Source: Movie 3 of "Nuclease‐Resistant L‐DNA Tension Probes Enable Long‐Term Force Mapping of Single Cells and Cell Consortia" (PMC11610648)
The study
The authors build surface-anchored DNA tension probes from either natural D-DNA or its mirror image, L-DNA, and compare them under cells in serum-containing medium, which contains nucleases. Each probe is a duplex with a fluorophore-quencher pair and a cRGDfk ligand for integrins. Unzipping the duplex, at about 12 pN, separates the pair and gives fluorescence; cutting of the probe can also do so.

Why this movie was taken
It applies the probes to groups of cells. Fibroblasts (line not stated) were seeded on both sides of a 500 µm barrier, which was removed about 3 h after seeding. After a title slide, the movie covers L-DNA and D-DNA surfaces, labelled in the frames. In the D-DNA part, brightfield is left and the probe fluorescence (TIRF, labelled force map) is right, in false colour from dark blue (low) to yellow (high). TIRF illumination is uneven, so edges and corners are dim. Printed clock, probably hours:minutes; scale bars 10 µm.

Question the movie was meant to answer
What fluorescence is seen on each probe surface over time as fibroblast sheets migrate, and how does it relate to the cells?

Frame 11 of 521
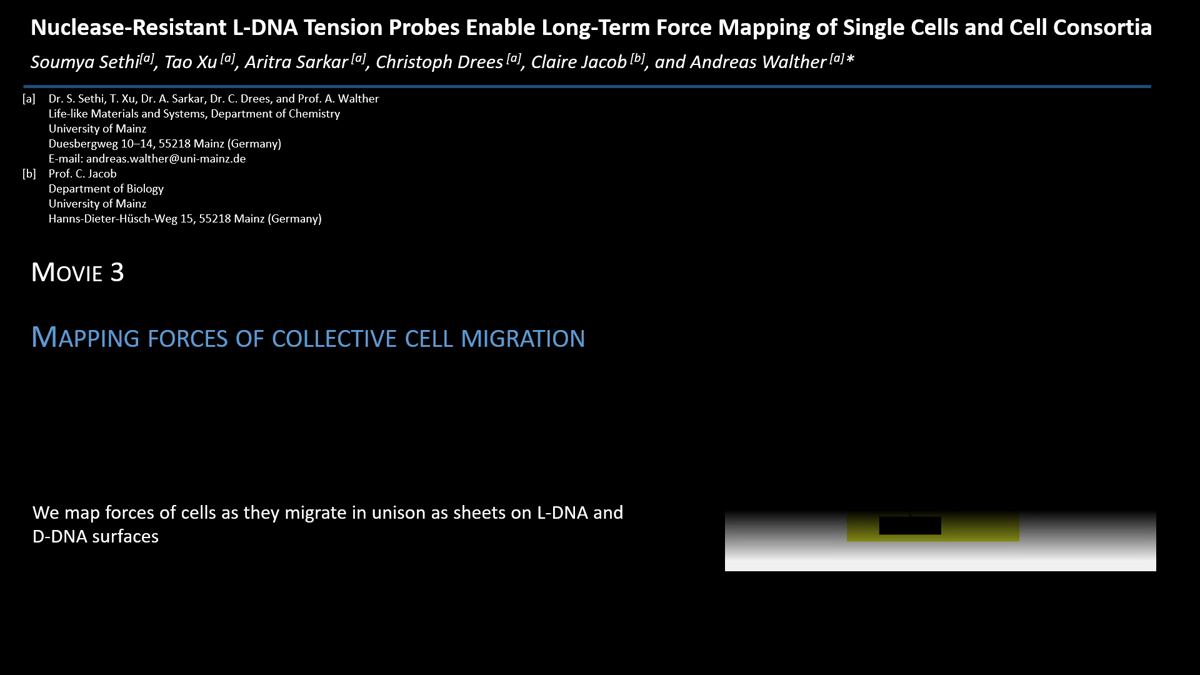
Fibroblasts pull on their surroundings through integrins, which bind the cRGDfk ligand outside the cell and connect through talin and vinculin to contractile actomyosin inside. Here each ligand hangs on a surface-anchored DNA duplex, so an integrin pulling above about 12 pN should unzip the duplex, part fluorophore from quencher and light up the spot beneath that adhesion. In migrating fibroblasts generally, new adhesions form under the leading lamellipodium, mature under myosin tension and are released at the rear. Removing the barrier gives two populations a free edge, and cells there would be expected to polarise and move into the 500 µm gap.

The complication is that serum nucleases, and probably nucleases from the cells themselves, can cut natural D-DNA and also free the fluorophore, without any force. Nucleases recognise right-handed DNA, so mirror-image L-DNA should largely escape them while unzipping at the same force. Signal confined to adhesions would favour tension; signal spreading over cell-free surface would favour cutting.

No cells or probe signal are visible yet: this frame is the title slide, announcing sheets migrating on L-DNA and D-DNA. Its title claims nuclease resistance, but the state of the fibroblasts and probes cannot be judged from it.

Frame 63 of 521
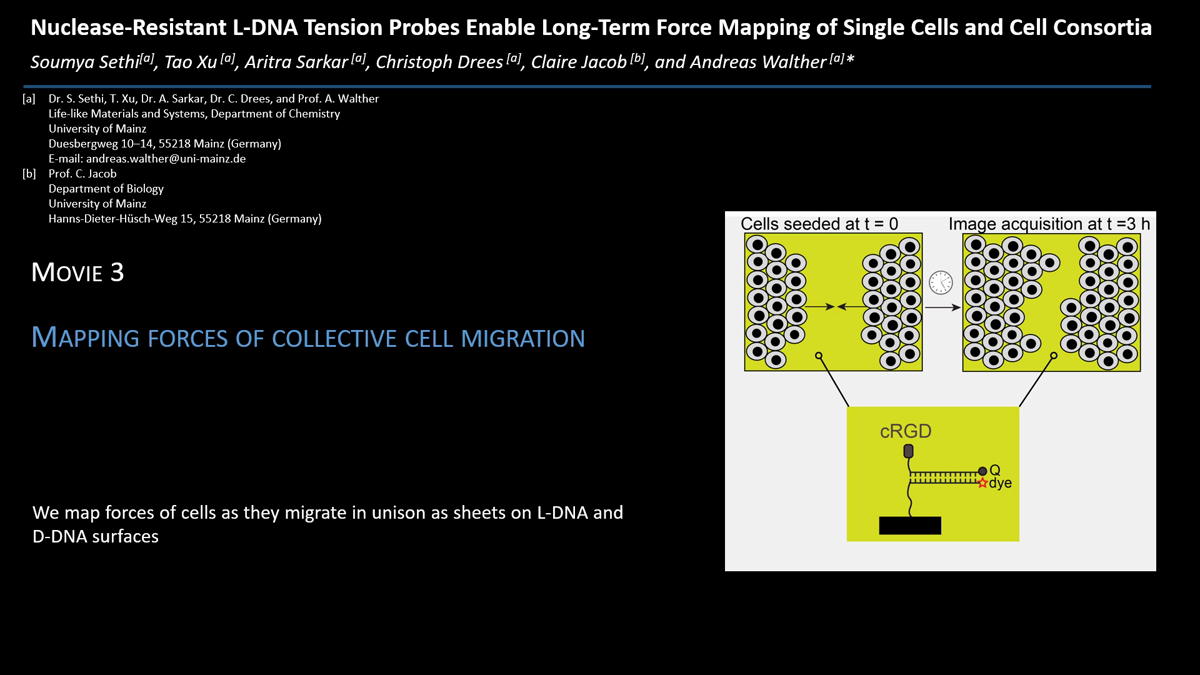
No living cells appear yet; the completed drawing only sets out the design, with two fibroblast groups facing a cell-free gap and imaging starting 3 h after seeding. It does show how an integrin would load the probe. The cRGD ligand and the surface anchor pull on opposite strands from the same end of the duplex, so the base pairs should open one after another, with dye and quencher parting at the far end.

As drawn, the quencher is on the integrin-bound strand and the dye on the anchored strand. Full rupture would therefore leave the dye glowing on the surface, probably without its ligand. Tension signal could then outlast an adhesion and accumulate as a trail behind a moving cell, so light on bare surface would not by itself prove cutting. Signal where no cell has been would be stronger evidence. Nucleases could also cut the dye loose, eventually dimming the surface.

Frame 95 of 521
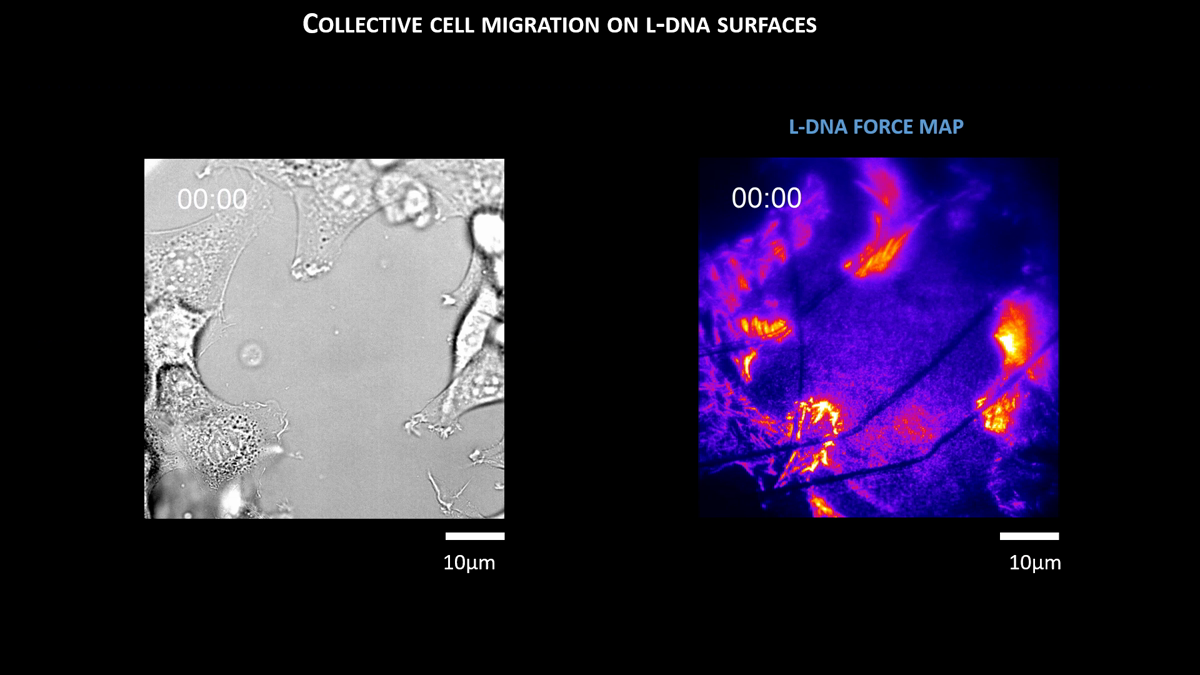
On L-DNA, the fibroblasts bordering the open space already pull on the surface, mainly beneath the edges and protrusions that face it. The cell at the top, for example, sends a broad protrusion into the gap, ending in a ruffled tip, and the probes shine just behind that tip in parallel streaks that run obliquely across the protrusion and up toward one of its concave margins. Bundled stress fibres pulling on clustered integrins above about 12 pN would produce such streaks, and fibres commonly follow a concave free edge. Weaker streaks lie under the cells to the left, well back from the edge, so load is not confined to leaders. Some could be left from the hours before imaging, since ruptured probes should stay lit.

The cell-free surface gives only a faint, grainy glow, probably from incompletely quenched probes and uneven illumination. This favours tension over widespread cutting, though one time point cannot show stability. The fibroblasts border an opening of only about 40 µm by the scale bar, so this is part of the original gap or a bay in one sheet.

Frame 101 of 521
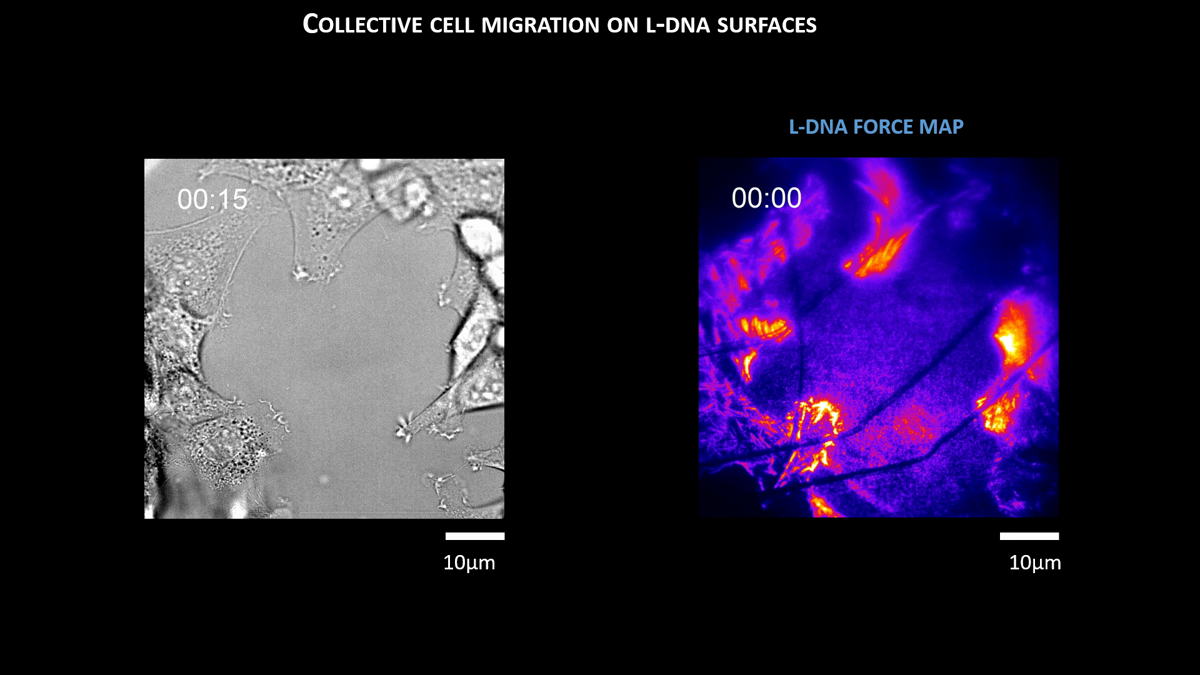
The fibroblasts on L-DNA are remodelling their leading edges faster than they are closing the opening: over 15 minutes its outline barely changes. At the tip of the top cell's protrusion, the thick ruffle has thinned to a narrow fringe with one denser corner, yet the tip has hardly moved. The granular cell at lower left has drawn back a slender process by a few micrometres while ruffles persist along its neighbouring margin. Across the opening, one cell's tip has gathered into a spiky cluster and edged forward by only about a micrometre.

Ruffles generally form when actin assembly lifts a lamellipodium that is not firmly attached, so these cells are probably testing the surface, with adhesion, myosin pull and retrograde actin flow offsetting protrusion.

The force map still reads 00:00 and is unchanged while brightfield reads 00:15, so it cannot show whether tension rose, fell or shifted during this remodelling, nor test probe stability.

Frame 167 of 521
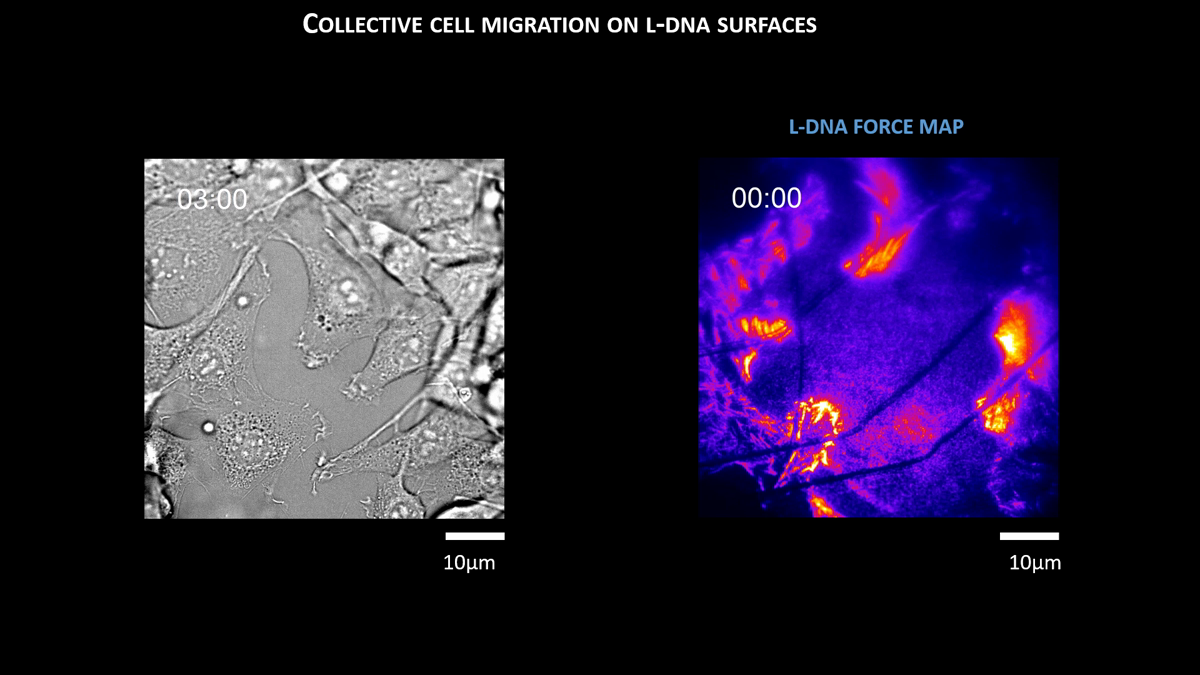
The fibroblasts are now crawling into the opening from several sides, and in under three hours they reduce it to a curved channel, about 6–8 µm wide along much of its length. The top cell shows the order of steps: its ruffling front gains roughly 5 µm within the first 15 minutes, then slows to a total of about 15 µm, while its nucleus moves forward into the protrusion mostly after 01:00. Actin assembly probably builds the front, and integrin-anchored myosin contraction then probably pulls the nucleus and body up behind it. A right-hand neighbour goes farther still: its ruffled corner travels about 20 µm obliquely into the opening, with its nucleus following.

Other cells use different shapes. The left-hand cells spread a thin, smooth-edged lamella, while on the right a spindle cell extends a long process with a ruffled tip, and the cells behind crowd and appear to overlap. The granular cell's body shifts only about 4 µm, although its ruffling front advances about 6 µm. Fronts thus advance individually, as expected of loosely coupled fibroblasts.

The force map is still held at 00:00. Its early bright patches lie under several margins that later advanced, but it cannot yet show whether tension moved with them.

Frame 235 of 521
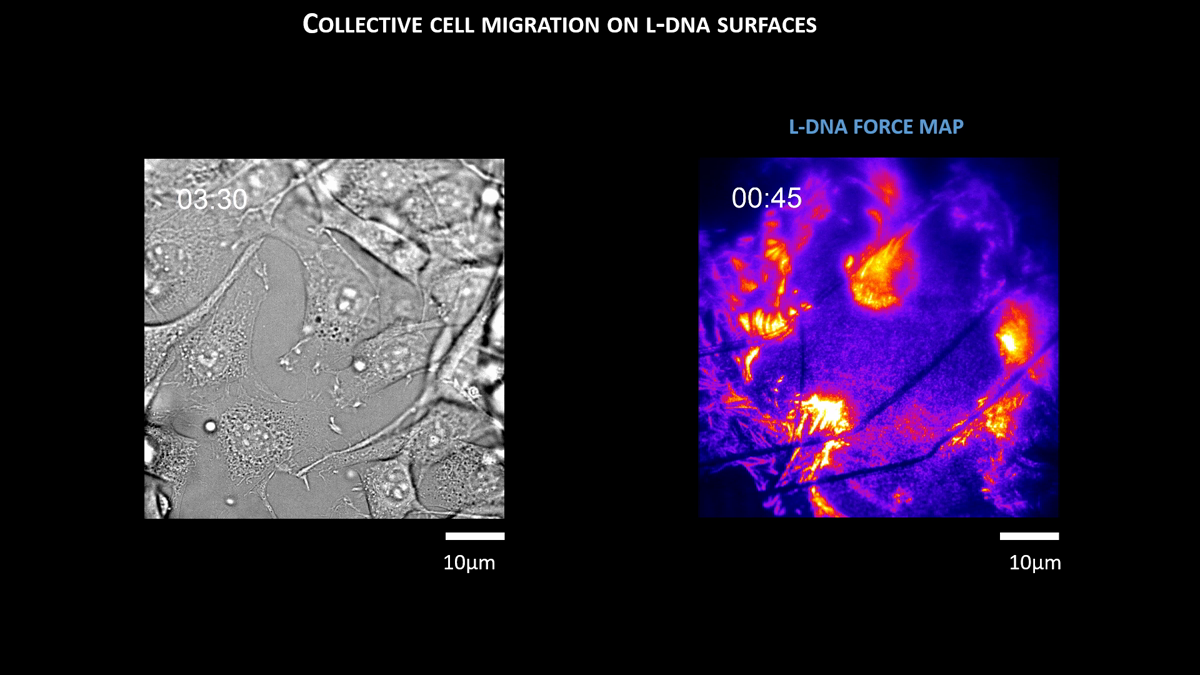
The fibroblasts are now loading fresh probes under their advancing edges, most clearly beneath the top cell. The lit area there barely changes in the first 15 minutes, then extends about 6 µm into the opening by 00:45, ending in a dense row of short streaks. New adhesions probably formed under the spreading front and began unzipping probes once myosin pulled on them. The original streaks persist behind, as expected if ruptured probes stay lit, so the map records accumulated pulling rather than present tension alone.

Other cells add signal in their own patterns. Streaks extend along the right-hand spindle cell's process, spots appear ahead of the left-hand cells' older adhesions, and the granular cell's patch fills in and brightens although that cell advanced little in brightfield, so strong pulling need not mean fast migration.

The open surface keeps its faint grain, which over 45 minutes argues against widespread cutting of L-DNA. Brightfield is held at 03:30, so these changes belong with its earlier 00:00–00:45 positions.

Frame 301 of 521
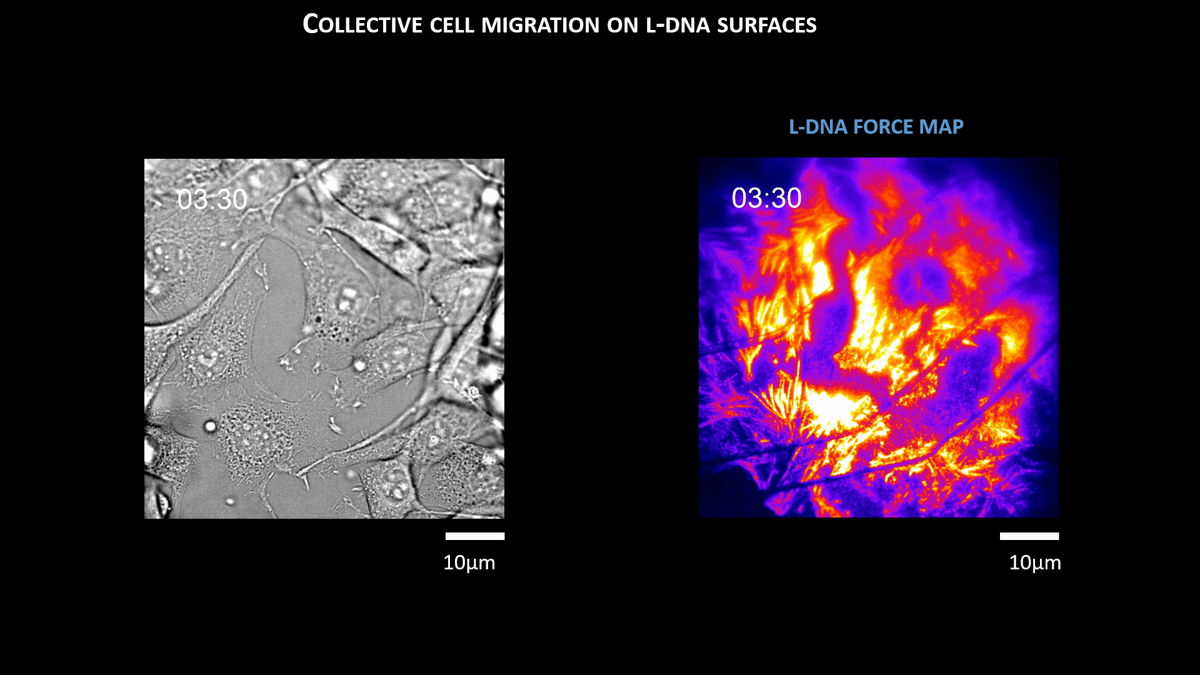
The fibroblasts keep unzipping fresh L-DNA probes as they advance, turning separate patches into a dense record of where they have pulled. The top cell adds rows of streaks at its front fairly steadily, about 12 µm between 00:45 and 03:30, and at matching clock times the lit front lies within about a micrometre of its brightfield edge, so pulling starts almost as soon as the edge arrives. Some streaks laid down around 00:45 go on brightening, so adhesions just behind the front probably kept rupturing probes; those present at 00:00 stay lit, though several dim somewhat, perhaps by photobleaching. The fast right-hand cell lays down its own streaks from about 01:15, beside patches already lit under its neighbours, and by 03:30 they meet the top cell's. A fan of streaks builds on the granular cell's left flank.

Both clocks now read 03:30, and the dimmest ribbon largely follows the cell-free channel between the left-hand and top cells. Even bordered by cells, it stays far darker than the adhesive zones, favouring local tension over widespread cutting. It brightens until about 01:45 and then nearly levels off, as neighbouring glare might. The blurred signal behind the fronts is harder to assign: overlapping ruptures are likely, but probe uptake or some cutting remains possible.

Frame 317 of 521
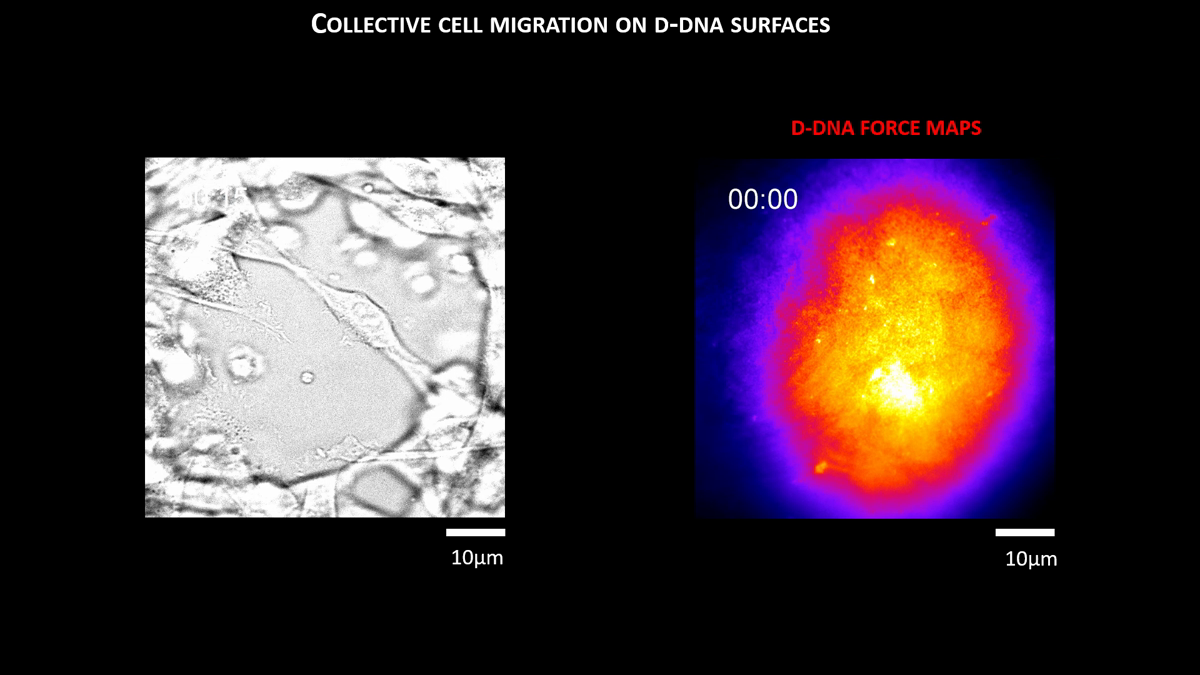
On D-DNA, the probes glow broadly with little relation to the fibroblasts, even at 00:00, about 3 h after seeding. The brightest patch lies over cell-free surface, and no cell margin carries the dense streaks seen on L-DNA. Integrin pulling cannot easily explain this; nucleases probably cut many probes before imaging, freeing dye from quencher wherever DNA was exposed. The oval shape follows the illumination, and incomplete quenching under different display scaling could contribute, so overall brightness proves little. The missing adhesion pattern is better evidence.

The fibroblasts are nevertheless attached and active. By 00:15 in brightfield, ruffles a few micrometres deep have appeared along the opening's lower margin, a small protrusion has grown from the spindle cell's flank, and the left-hand process looks more branched, although altered exposure and focus may exaggerate this. The opening itself barely changes. These cells may be pulling through remaining cRGD or adsorbed serum proteins without the map revealing it.

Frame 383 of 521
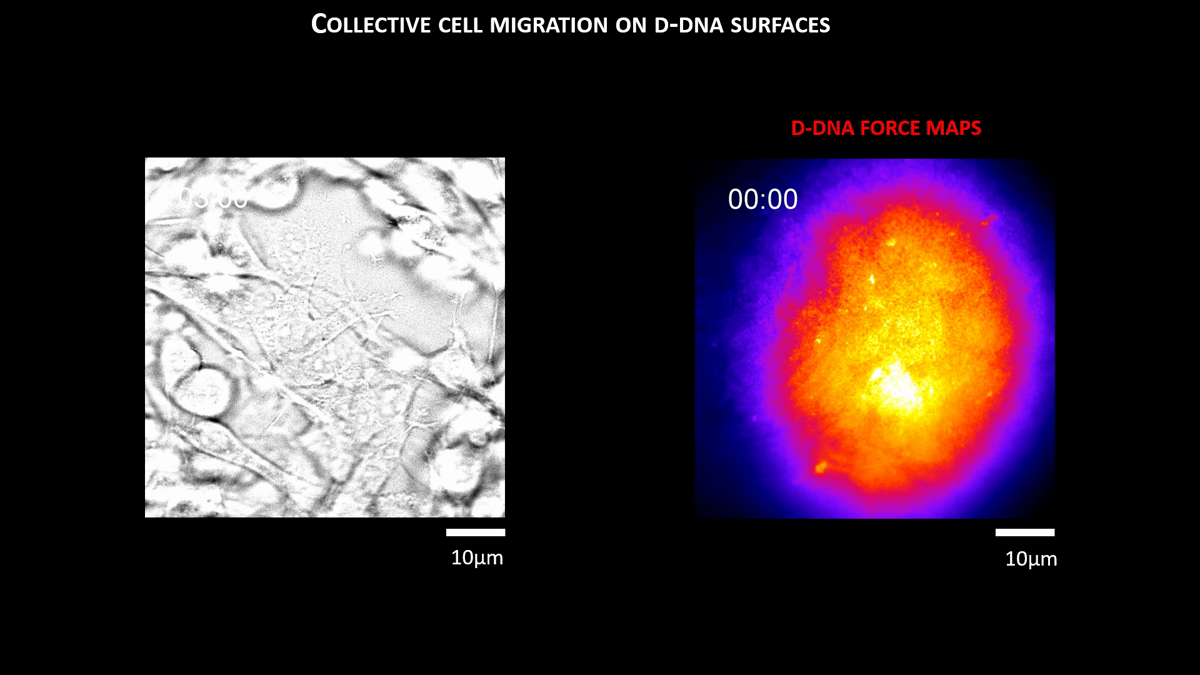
The fibroblasts are migrating and spreading well on D-DNA: between 00:15 and 03:00 they cover most of the lower opening, leaving mainly its upper right part free. They do so in different ways. The left-hand granular cell flattens into the space, its nucleus advancing roughly 9 µm between 01:00 and 02:30, while the spindle cell widens its lamella around a nucleus that barely moves until 02:00. Cells from the lower margin extend upward, and by 03:00 thin bodies and processes cross and seem to overlap, consistent with loose coupling.

One cell at the lower left does the opposite: flat and angular at 02:30, it draws in and by 03:00 is a smooth ball about 10 µm across. Adherent cells typically round up like this to enter mitosis, taking down most of their adhesions, so this is probably a cell preparing to divide, although rounding alone does not prove it.

The spreading elsewhere needs adhesion and probably myosin traction, so the missing adhesion pattern is unlikely to mean that these cells cannot pull. If nucleases have removed many cRGD ligands, adsorbed serum proteins or secreted fibronectin probably help support them.

The force map is still held at 00:00, so how its signal responded to the arriving cells cannot yet be judged.

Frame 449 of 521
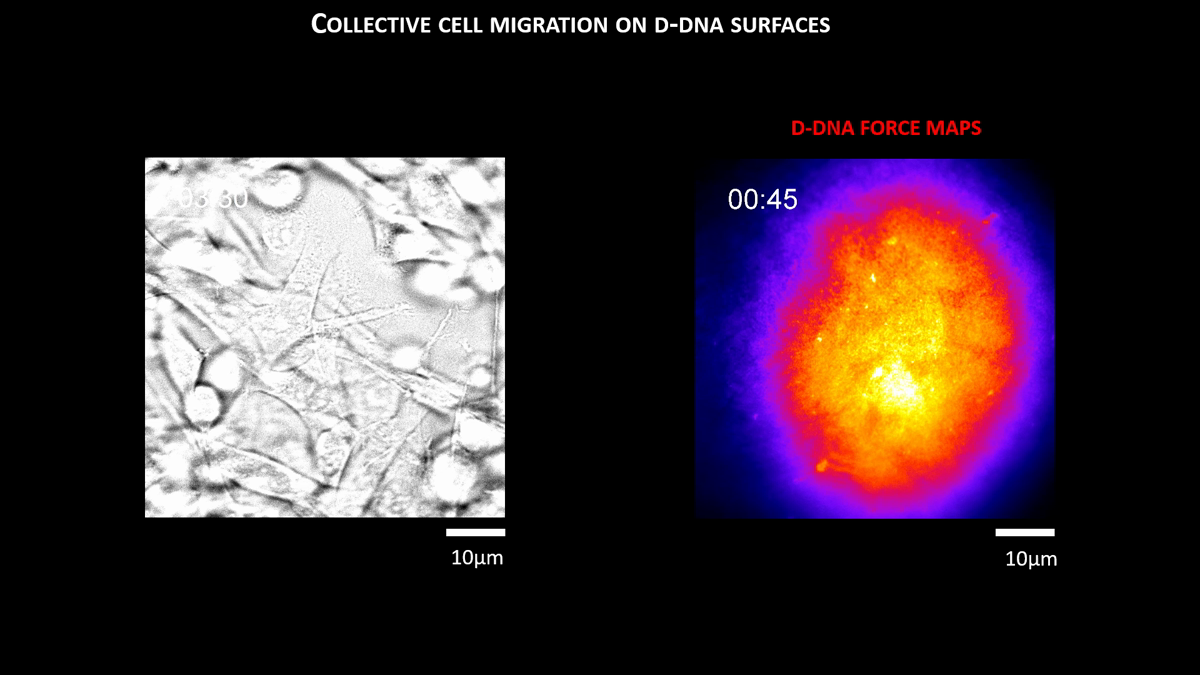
The D-DNA probes still do not report where the fibroblasts pull. From 00:00 to 00:45 the broad glow keeps its shape, its brightest patch stays in place, and no distinct streaks appear at cell margins. Over the same 45 minutes on L-DNA, the top cell added about 6 µm of fresh signal. Many D-DNA probes were probably already cut, leaving fewer intact duplexes to unzip, although weak new tension signal could be hidden by the background. Much of the glow, open surface included, dims by a few percent, mostly in the first 15 minutes, which could be photobleaching or cut dye leaving. A further broad rise from cutting is not evident.

The cells themselves are healthy enough to divide. The cell that had rounded up at the lower left is pinched into two lobes at 03:15, and by 03:30 two separate round daughters sit side by side, as expected of cytokinesis. Its rounding and division leave a smooth area beside it. Meanwhile the thin overlapping cells have sharpened into straight processes, two of them reaching from a branched cell into the upper opening, which persists. Brightfield then holds at 03:30, so these events cannot yet be matched to the force map.

